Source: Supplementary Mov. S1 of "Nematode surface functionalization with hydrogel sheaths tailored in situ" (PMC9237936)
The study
The authors coat living nematodes with a thin hydrogel sheath. Worms are first immersed in horseradish peroxidase carrying a lipid-like anchor (BAM-HRP), which attaches to the cuticle, then in a phenol-bearing polymer with hydrogen peroxide, which the enzyme cross-links into a gel. They then test the worms' viability, behaviour and possible new functions.

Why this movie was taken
It belongs to the locomotion test. Wild-type (N2) Caenorhabditis elegans are filmed on an agar assay plate with a camera on a stereo microscope. Top panel, labelled "Non-coated": a worm without a sheath. Bottom panel, labelled "Coated": a worm with a sheath, in this set of experiments made of alginate-phenol labelled with aminofluorescein. The view is in transmitted light with an orange background; no fluorescence is shown, so colour does not report the sheath. Recording was at 60 frames per second; the playback speed is not stated and no clock is printed. Scale bar 200 µm in each panel.

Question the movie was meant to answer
How do a coated and a non-coated worm move on agar, and does their locomotion differ in speed?

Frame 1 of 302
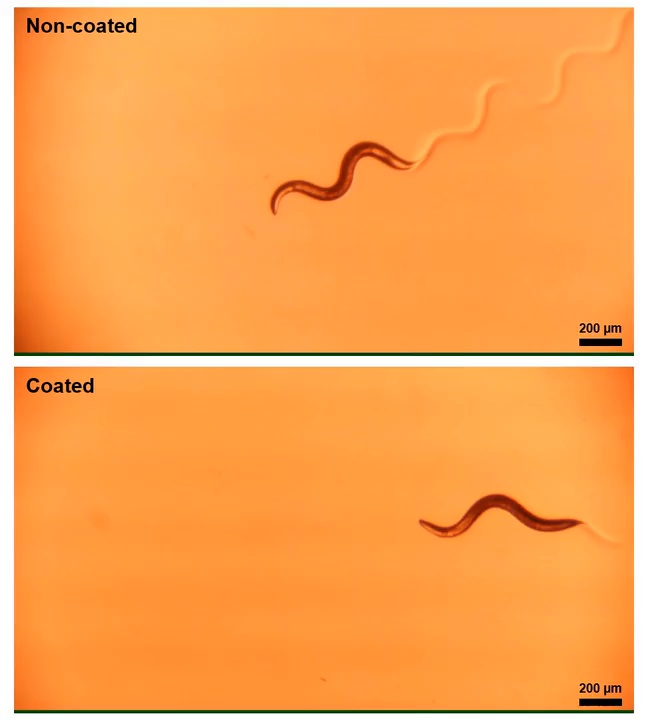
Each worm crawls on agar by passing dorsoventral bends backward from head to tail. In C. elegans generally, cholinergic motor neurons excite body-wall muscle on one side while GABAergic neurons relax the opposite side, and stretch feedback carries the bend along the body. The pressurised body and elastic cuticle act as the skeleton. A thin water film presses the worm into the agar, so the groove it makes resists sideways slip and turns the wave into forward thrust. The experiment asks whether a gel cross-linked onto the cuticle hampers this, by stiffening the body, adding drag or changing the grip on the agar; it could also leave the wave intact.

Both worms, roughly 0.9 mm long and so probably young adults or close to it, hold a smooth S-shaped posture with alternating bends, which argues against paralysis. The non-coated worm has left a sinuous groove leading to its tail, evidence that it has been crawling forward, head away from the track, with little slip. The coated worm also trails a short groove, so it too has probably been advancing. Its bends look shallower, but one posture cannot separate a sheath effect from wave phase or individual variation. The sheath itself is not resolved, and speed cannot yet be judged.

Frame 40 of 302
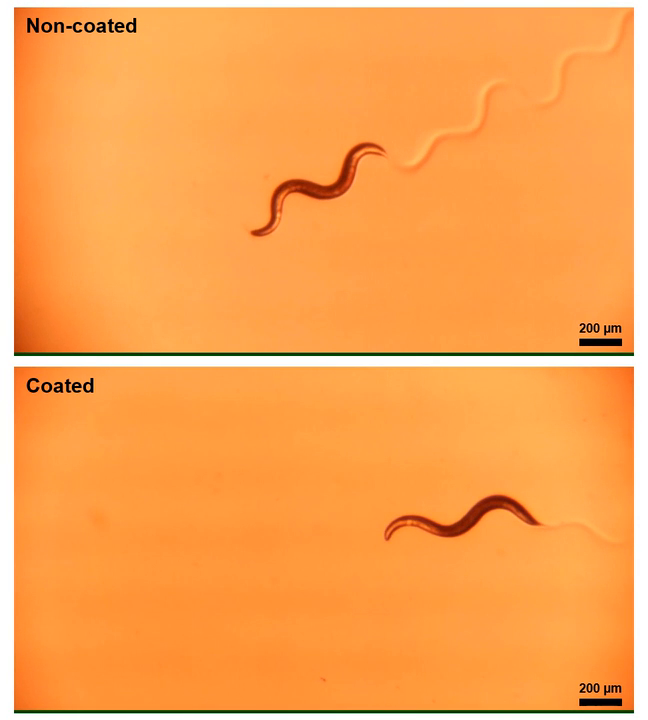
Both worms are crawling forward with almost no slip. The established crests and troughs stay nearly fixed on the agar while each body threads through them, so in the worm's own frame the wave travels toward the tail. Each tail leaves fresh groove along the path the body occupied, confirming that the coated worm is advancing.

Each head has swung to the opposite side and begun a new bend, so head and neck muscle still alternates under the sheath. Presumably motor neurons and stretch feedback are passing each bend back to the next segments.

The coated worm advanced about 200 µm along its path, against roughly 150–170 µm for the non-coated worm, so this stretch gives no sign of added drag slowing it. Its bends remain shallower, probably turning more path length into net progress; slight stiffening or individual gait could explain that. One worm each over a partial cycle cannot establish a speed difference.

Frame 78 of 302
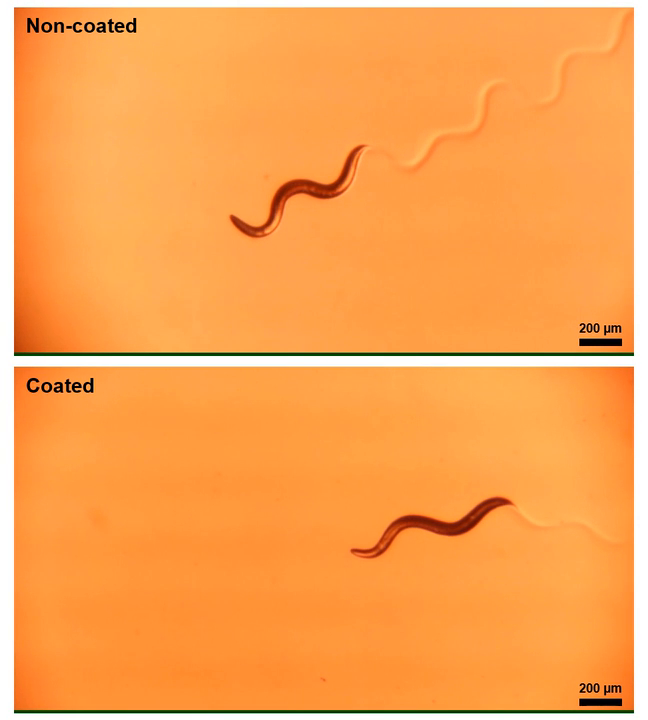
Both worms keep crawling forward, each adding a new bend at the head while the tail leaves its oldest one. In the coated worm, the head first extends along the existing curve, then hooks to the opposite side after about frame 60 and opens a new trough. The non-coated head deepens the bend it had begun, with its nose straightening briefly near frame 58 before curling further. In C. elegans generally, head motor circuits set each new bend and B-type motor neurons pass it back using stretch from the segment ahead [PMC8560089]; the mid-body crests, still nearly fixed on the agar, fit that relay.

The coated worm advances about 170–180 µm along its track, close to its earlier pace. The non-coated worm manages only about 90–100 µm, barely more than half its previous stretch, so the gap has widened mainly because this worm slowed, probably an ordinary fluctuation in motor drive. The sheath, if intact, is thus compliant enough for the neck to reverse curvature. The coated worm's lead does not show that gel speeds crawling.

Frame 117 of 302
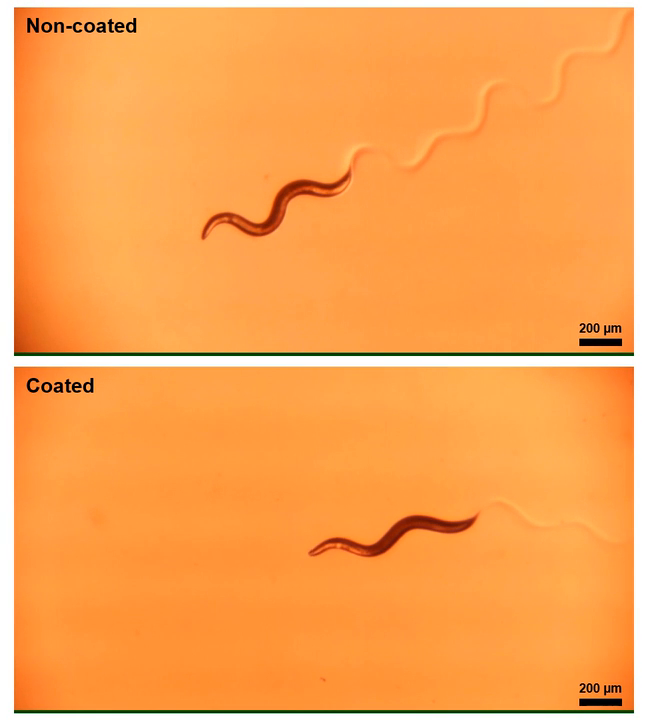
Both worms complete another head reversal and keep crawling forward, so rhythmic alternation between dorsal and ventral head muscle continues under the coating. Each head first extends out of its trough, then turns over at about the same time, around frames 97–104, leaving a new crest just behind it. So far the non-coated head hooks more sharply, but the coated worm's arc has only just begun and its final depth cannot yet be judged. Behind the neck the difference is clearer: the coated trunk stays about 30% less curved throughout this stretch, even as its bends travel backward. That makes wave phase a weak explanation for the shallower trunk; slight stiffening and individual gait remain possible.

Older bends stay nearly in place on the agar as the bodies thread through them, and both tails pass the crests they previously occupied with little sideways slip. The coated worm advances about 190–205 µm along its track. The non-coated worm covers roughly 150–160 µm, recovering from its slower stretch, which fits a fluctuation in motor drive. The sheath, if intact, is not visibly preventing thrust or steady propagation, but this pair cannot separate coating from individual speed.

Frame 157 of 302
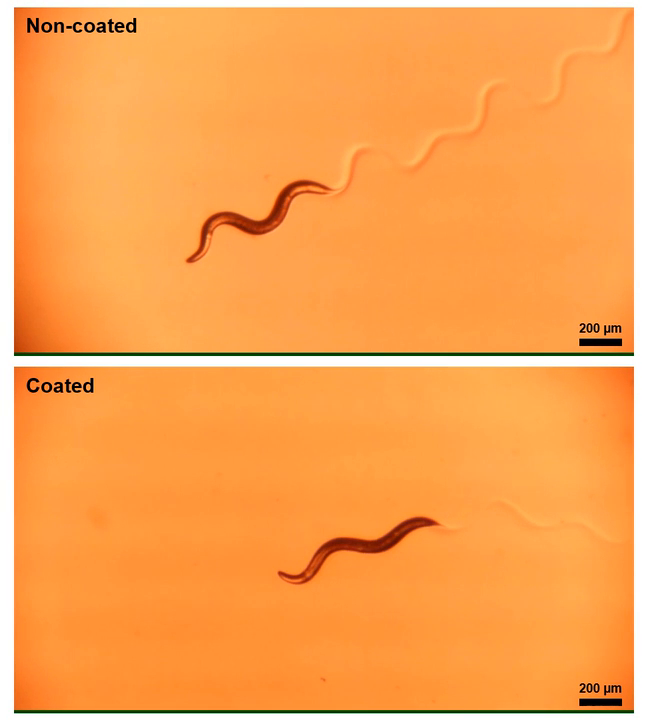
The coated worm bends its neck sharply, which shows that the sheath, if intact, does not impose a low ceiling on curvature there. Its head swings almost perpendicular to its course by frames 130–137, then reverses by about frame 144 and opens a new trough. The neck bend now matches the non-coated worm's in depth, yet the trunk behind it stays roughly 30% less curved at every phase of the passing wave. Wave phase therefore cannot account for the shallow trunk. The contrast instead suggests that the coated worm's bends lose more depth as they travel back, through individual gait, weaker trunk drive or slight stiffening.

The non-coated head deepens its matching bend for longer and turns over slightly later, near frame 150, so its head rhythm now lags a little. The coated worm again travels farther along its track, about 200–220 µm against 125–140 µm, fitting a faster cycle. Both worms still thread through crests nearly fixed on the agar, so the new bends are passing backward with little slip. Their deep, one-sided head bends probably steer both onto steeper courses; whether the turns persist is not yet clear.

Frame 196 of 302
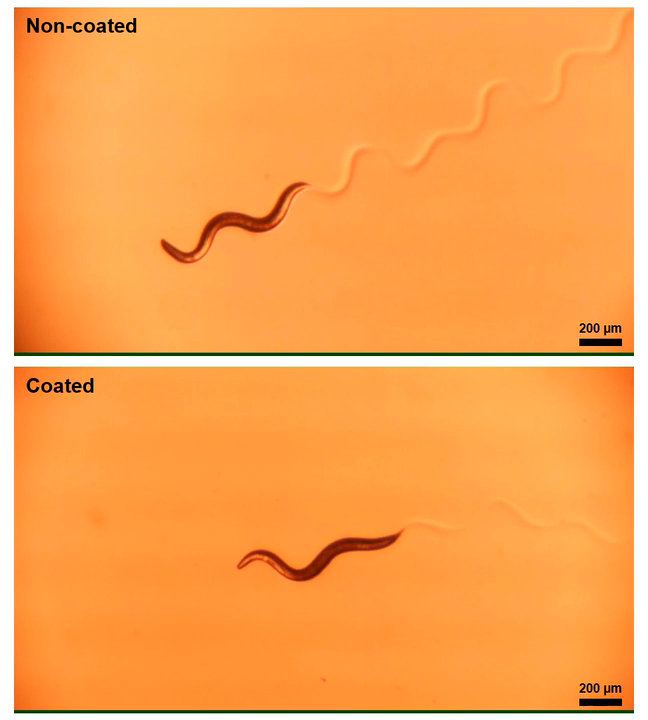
The coated worm finishes another half-cycle of head bending, so its neck muscles are alternating quickly as well as deeply. Its head hooks steeply out of the trough by about frame 170, turns over near frames 177–183, and now curls down the far side of a new crest. The non-coated head swings through the same stroke more slowly: it hooks visibly only around frame 170, reaches its steepest angle near frames 190–199, and is still extending out of the bend, so its lag has grown.

The opposing bends bring both heads back toward their earlier courses, so the possible steepening did not last. The coated worm's new trough stays in place on the agar as the neck threads through and is deeper than the bends farther back. Some such taper is normal, since bending is largest near the head in free-moving worms [PMC8560089]. It is steeper here, however: the coated hind trunk bends about half as sharply as the neck, against roughly 70% in the non-coated worm. Head drive is thus strong under the coating, while the cause of the weaker trunk bending stays open.

The coated worm advances roughly 190–210 µm along its track, the non-coated one only 110–125 µm, both with little slip; a faster rhythm probably explains much of the lead.

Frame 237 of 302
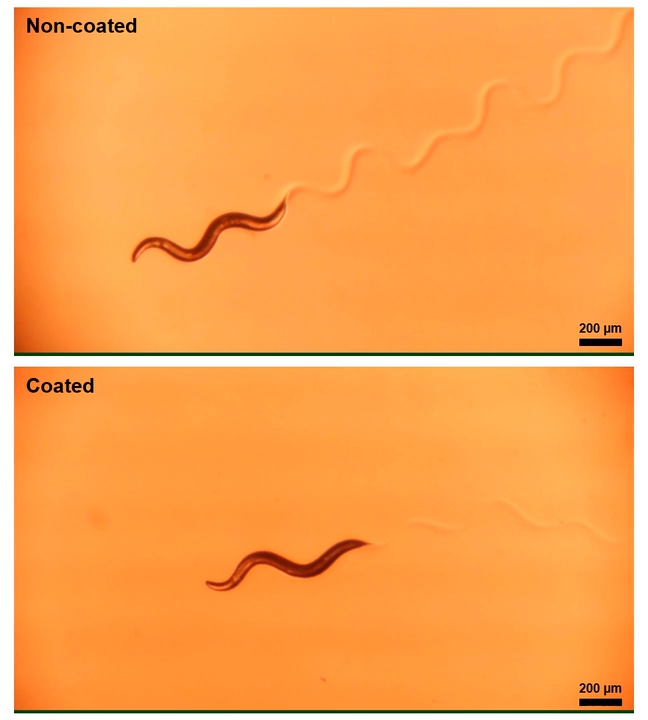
The coated worm completes another half-cycle of head bending while the non-coated head only now turns over the crest its counterpart rounded about 40 frames earlier. Neck muscle in the coated worm hooks the head steeply across its course by frames 203–217, then the opposite side takes over near frames 217–223 and opens a new trough. Its last three reversals fall about 40 frames apart, so its rhythm is steady as well as fast. The non-coated head extends until about frame 217 before curling over, leaving the two heads nearly in antiphase.

Mid-body crests and troughs stay fixed on the agar in both worms, so neither gains its pace by slipping. The coated worm's fainter, patchy groove therefore does not show weaker grip; lighting and groove direction could explain it. It advances about 170–200 µm along its track, against 130–170 µm, again fitting quicker cycling. That difference probably reflects individual motor drive, though one pair cannot exclude a coating effect.

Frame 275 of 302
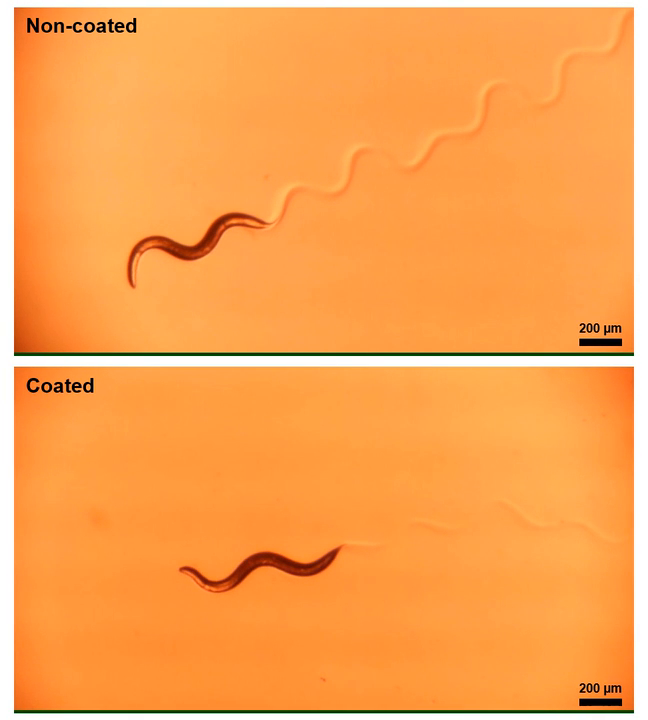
Both worms keep crawling forward, but the coated worm's head rhythm slows and its speed advantage disappears. Its nose starts to curl out of the new trough, then straightens along it by frames 243–250. The neck hooks deeply at frames 262–269, and only near frame 273 does the tip turn over. That half-cycle lasts about 55 frames, against roughly 40 for the ones just before it, so the delay comes in the head, where each new bend is set.

The non-coated nose likewise straightens briefly near frame 250, then resumes the same bend until the head points across its course. Both noses have made such reversible deflections earlier too. They are probably small exploratory head movements added to the slower crawling wave; the sheath, if intact, does not prevent them.

Both worms advance roughly 125–150 µm along their tracks, threading through nearly fixed mid-body bends. The coated worm thus changes pace under the same coating, which favours fluctuating motor drive over a constant gel effect on speed. Whether the non-coated worm's deep bend becomes a lasting turn is not yet clear.

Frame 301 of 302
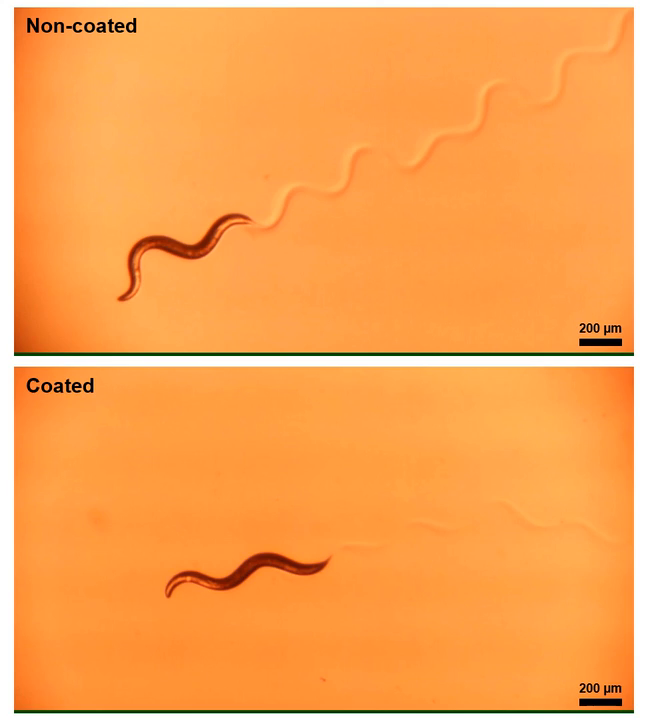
The non-coated worm swings back from its deep head bend, so that bend was a steering stroke and so far has not become a lasting turn. Its nose keeps curling away from its course until about frame 284; opposing neck muscle then takes over by about frame 288 and points the tip forward again by frame 301. This half-cycle was its longest, roughly 75–85 frames against about 60 for its earlier ones.

The coated worm's neck relaxes sideways, flattening the trough it had just opened, then curls over a new crest. The nose briefly straightens near frame 297 before hooking down again, probably another small exploratory movement superimposed on the crawling wave.

Both bodies thread through nearly fixed mid-body bends, each advancing about 75–90 µm, so their paces remain similar. Across the movie the coated worm travels about 1.3 mm along its track against 1.0 mm, a lead built up steadily until about frame 237, when its rhythm slowed. The coating, if intact, leaves forward crawling, steering and wave propagation working; whether it changes average speed needs many worms.

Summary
Both worms crawl forward throughout, with no reversal, sustained pause or lasting turn. Head and neck muscle starts each dorsoventral bend. In *C. elegans* generally, motor neurons and stretch feedback relay it tailward [PMC8560089], and the agar resists sideways slip, turning the wave into thrust. The mid-body bends staying nearly fixed on the agar as each body threads through fit this mechanism.

Frames 1–117: both heads alternate sides, and the coated worm covers about 0.55 mm of track against 0.40 mm, partly because the non-coated worm slows at frames 40–78. Frames 117–237: the coated head reverses about every 40 frames, the non-coated one about every 60, so the heads drift nearly to antiphase; the coated worm advances about 0.56 mm against 0.39 mm. Frames 237–301: the coated rhythm slows to about 55 frames per half-cycle and the paces converge at roughly 0.2 mm each. The non-coated worm makes its longest head bend, about 75–85 frames, then swings back by frame 301.

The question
The movie answers this partly. It shows clearly that the coated worm crawls, steers and propagates bends much as the non-coated worm does (frames 1, 78, 157, 237 and 301), with no visible slowing relative to its partner.

From frame 1 to 301 the coated worm's net displacement is about 1.25 mm against 0.85 mm. Path length differs less, roughly 1.3 against 1.0 mm, because its shallower bends waste less path. In the middle stretch each half-cycle carries both worms a similar distance, about 0.2 mm, so the coated worm's lead comes mainly from cycling faster. Heavier external load generally makes worms undulate more slowly and bend more [PMC8560089]; this coated worm does the opposite, which argues against a large added drag.

One worm per condition cannot separate coating from individual drive. If the file plays at the recorded 60 frames per second, the average track speeds would be about 260 and 200 µm/s, but the playback rate is not stated. The sheath cannot be seen, so its integrity is assumed.

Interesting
1. The coated worm's trunk is about 25–30% less curved than the non-coated one's in every interval, so wave phase does not explain it, although its neck can bend nearly as deeply (frames 130–137, 203–208). Its bends also lose more depth toward the tail. Slight trunk stiffening by gel, weaker trunk drive or individual gait could explain this. High confidence in the difference between these two worms, low confidence in a coating effect. Test: measure curvature along many bodies before and after coating, with enzyme-only controls and gels of different stiffness.

2. Both noses repeatedly straighten or deflect within a larger head bend (coated near frames 46, 126, 243 and 297; non-coated near 58, 127, 211 and 251). These may be exploratory movements superimposed on crawling, suggesting that fine head control and perhaps sensory sampling survive coating. High confidence in the movement, low in its function. Test: high-magnification head tracking and odour-gradient assays.

3. The coated worm's groove is fainter and patchy (frames 157–301), though its bends barely slip. Gel might spread the load or alter the water film. The non-coated groove also has gaps, and in each worm they fall mainly on one slope of the wave, so oblique lighting and groove direction are the likelier cause. Low confidence in a gel effect. Test: profile groove depth under matched lighting and measure slip on agars of different firmness.

